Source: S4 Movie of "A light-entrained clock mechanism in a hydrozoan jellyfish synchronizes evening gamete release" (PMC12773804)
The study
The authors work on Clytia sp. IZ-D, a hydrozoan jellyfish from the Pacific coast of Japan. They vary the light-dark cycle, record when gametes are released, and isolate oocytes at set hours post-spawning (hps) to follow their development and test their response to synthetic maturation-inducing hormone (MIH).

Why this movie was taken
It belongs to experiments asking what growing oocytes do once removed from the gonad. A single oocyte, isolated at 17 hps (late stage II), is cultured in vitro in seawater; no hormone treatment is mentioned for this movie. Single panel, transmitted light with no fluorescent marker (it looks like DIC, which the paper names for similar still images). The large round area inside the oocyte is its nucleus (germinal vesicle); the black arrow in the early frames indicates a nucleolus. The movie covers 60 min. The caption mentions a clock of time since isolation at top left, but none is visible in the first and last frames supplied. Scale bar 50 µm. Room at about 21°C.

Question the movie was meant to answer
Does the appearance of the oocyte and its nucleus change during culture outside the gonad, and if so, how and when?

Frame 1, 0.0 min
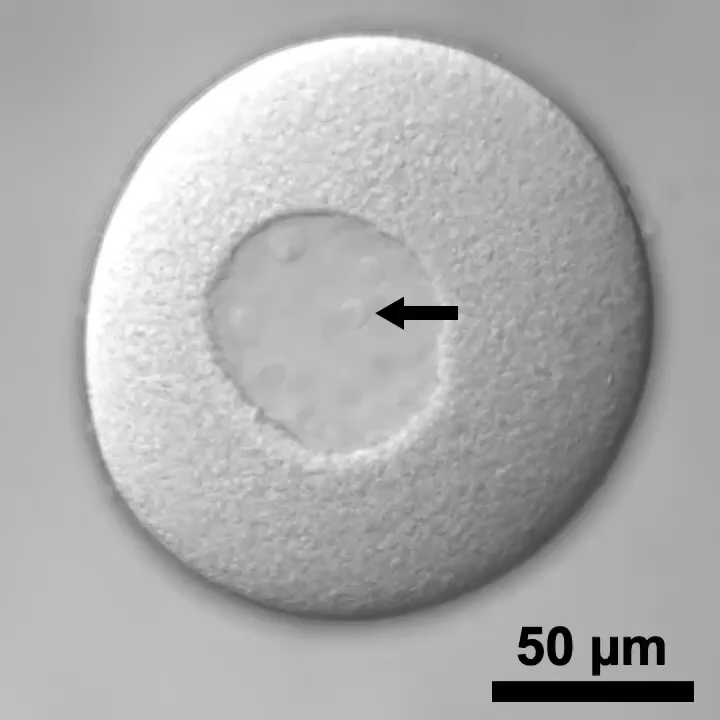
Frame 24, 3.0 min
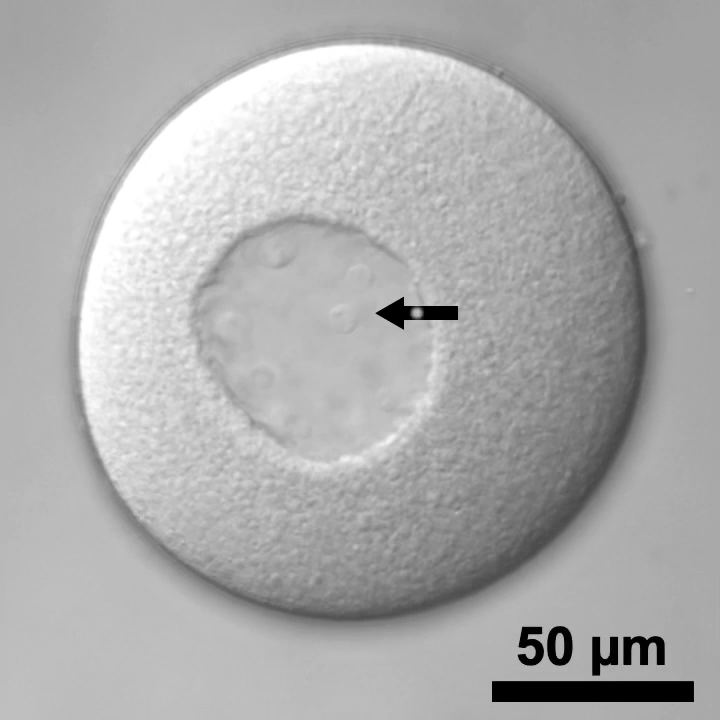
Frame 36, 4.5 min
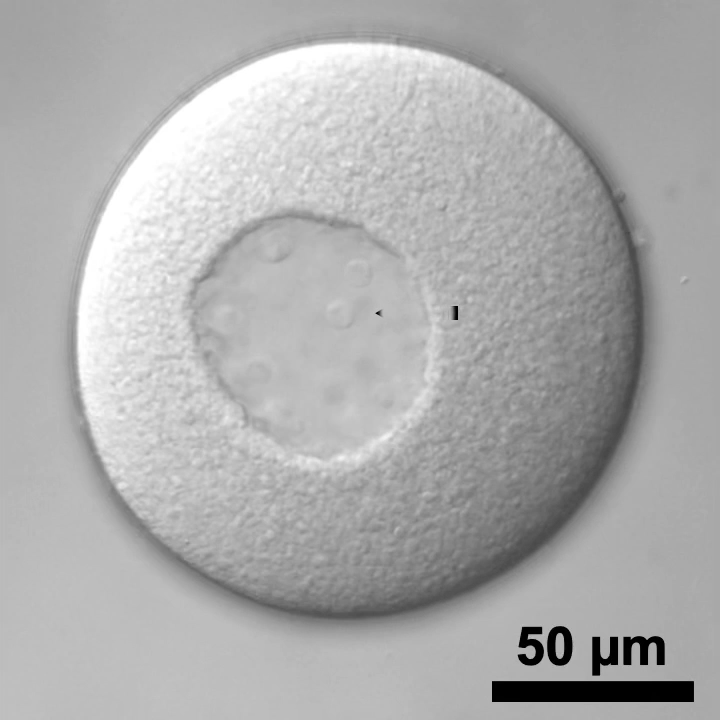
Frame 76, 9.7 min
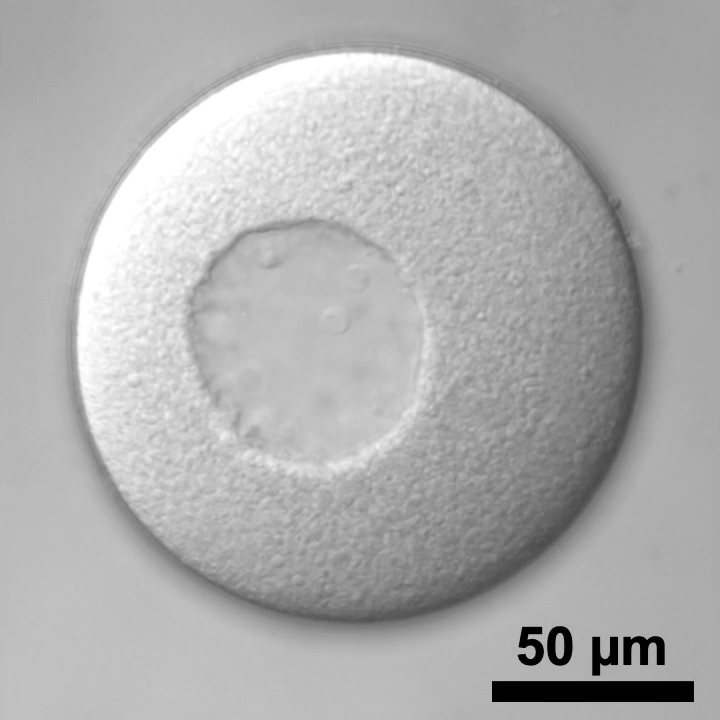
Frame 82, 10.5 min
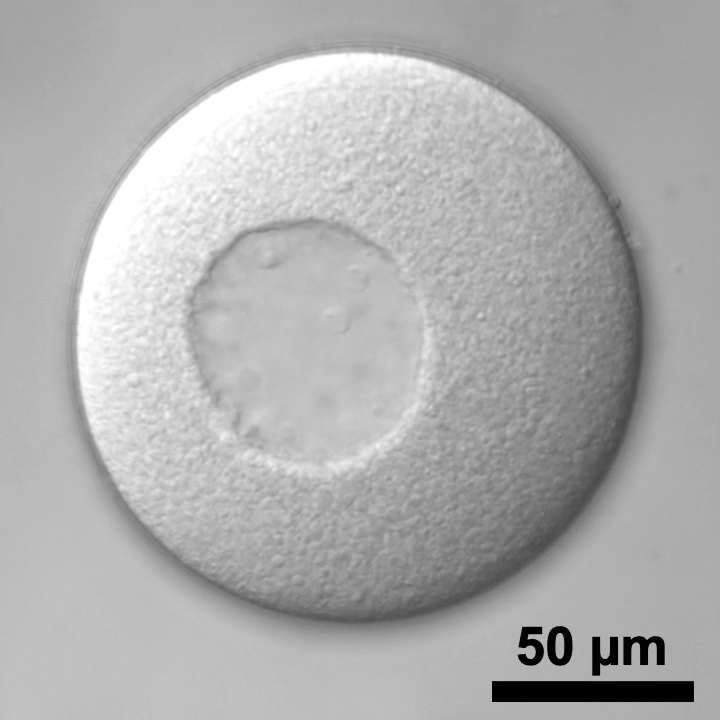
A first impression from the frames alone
An isolated late stage II oocyte loses its distinct nucleoli within an hour, without added hormone and without germinal vesicle breakdown. The frames show several crisp nucleolar rings at the start, weaker rings by about 30-40 min and a nearly uniform nucleoplasm with vague spots by 50-60 min, while cytoplasmic granules and envelope stay sharp. In C. hemisphaerica the absence of a visible nucleolus marks full-grown, still-arrested oocytes, so the oocyte probably carries out part of the stage II to III transition by itself. An hour is fast for the end of a growth programme, and the cell does not grow meanwhile. I infer that the gonad may normally slow this step, so that isolation releases it. A nucleolar stress response to culture is the main rival. One oocyte without an in-gonad control cannot decide between them.

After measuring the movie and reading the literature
Isolated jellyfish oocyte loses its nucleoli in an hour
One filmed jellyfish egg cell, taken out of the gonad, lost its visible nucleoli over about an hour, a self-driven last step of growth that the source paper already reports and that takes a similar time inside the gonad.

The tests that would settle cause could not be run: there is no z-stack, no nucleolar marker, no film of oocytes in the gonad, and this oocyte received no hormone. What follows is one oocyte in one movie, read with the paper's population data.

The observation is real. An oocyte isolated 17 hours post-spawning begins with about eight to ten rounded bodies in its germinal vesicle and ends about an hour later with a nearly plain nucleus. The movie holds 62 true images, about one per minute. Nuclear texture falls from 1.60 at minute 6 to 1.14 at minute 60, unevenly, while cytoplasmic texture rises. A second filter gives 1.91 at minute 5 and 1.18 at the end, within the 1.06-1.26 of the full-grown S3 oocyte. That filter reaches baseline at minute 35, when faint rings are still visible, so it does not time the final loss. Box contrast fell clearly in only two of five tracked nucleoli, because the envelope intrudes; individual losses rest on inspection. Bodies blur and reappear, but fading at several places in a sharp cell is not explained by focus alone. Diameter stays at 139-141 um.

That the oocyte completes the stage II to III step by itself is the paper's own conclusion: Fig 7 is titled 'Late stage II oocytes autonomously develop to stage III', and the text cites this movie.

The added inference, that isolation releases a gonad brake, is not supported. Oocytes taken from the gonad go from 100% with nucleoli at 17 h (n=50) to about 12% at 18 h (n=95). One hour in culture gives the same hormone response as that hour in the gonad, and similar fractions in constant dark (read by eye, differently selected oocytes). A difference of minutes would be missed. Culture stress is unlikely but not excluded.

Two points are worth passing on. The '45 min' panel of Fig 7B looks by eye like the last movie frame, about 60 min by its captions, whereas movie minute 45 still shows faint nucleoli: perhaps a labelling slip. And the oocyte measures about 140 um, below the paper's 160-180 um for late stage II, unresolved.

What is left as new is small: three of five tracked nucleoli look like a ring with an inner dot while fading. S2 Fig already shows structured nucleoli, and my size fit failed. The finding is sound but already published by the authors, with the data that decide its interpretation.

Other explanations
1. Isolation releases a gonad brake (first reader's inference). About 0.04. The direct test (same oocytes filmed in the gonad) does not exist here. Against: the loss takes about the same hour in the gonad (Figs 5F, 6B, 6F). In constant dark, 17 hps oocytes cultured 1 h respond at about 25% (10^-5 M) and 16% (10^-8 M), against about 24% and 14% for oocytes isolated at 18 hps (bars read by eye). Caveats: the cultured oocytes were isolated at late stage II, the others were grown oocytes in general; population samples an hour apart would miss a delay of some minutes.
2. Nucleolar stress from dissection or culture. About 0.04. Against: similar timing in vivo, and sister oocytes go on to respond normally. For: no marker, no in-gonad film. Oocytes isolated earlier do not reach stage III, but their nucleoli are not shown.
3. Focus drift only. About 0.02. For: focus varies, and single bodies blur and return. Against: bodies at several places fade while cytoplasm and envelope stay sharp, and none returns at its first contrast (by eye).

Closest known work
Nearest: PMC12773804 (source, opened): same oocyte, same conclusion, with gonad timing and hormone tests. Left over: the ring-with-dot fading form and the figure/movie time mismatch.
PMC7290932 (opened at passages): C. hemisphaerica stage II has a fragmented nucleolus, stage III none visible, and full-grown oocytes answer MIH. Same marker; another species, and no live film of the loss in the passages read.
PMC13228488 (zebrafish and mouse, opened at passages): nucleolar number and layering change during oogenesis; other animals, not a one-hour loss.
PMC13743745 and PMC10513380 (abstracts in search only): reduced rRNA synthesis reorganises nucleoli; relevant only to mechanism.

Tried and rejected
Disc-model fit of nucleolar diameter: jumped between rings and hit the search limit; no size curve claimed. Box contrast of tracked nucleoli: fell clearly in 2 of 5, rose in 2 of 5, near-envelope boxes contaminated; not used as evidence. GV area rose early, but the segmentation leaves out nucleoli next to the edge; no swelling claimed. GV texture at min 0-3 is dominated by the drawn arrow. S3 captions are not linear in time, so they cannot calibrate the S4 clock.

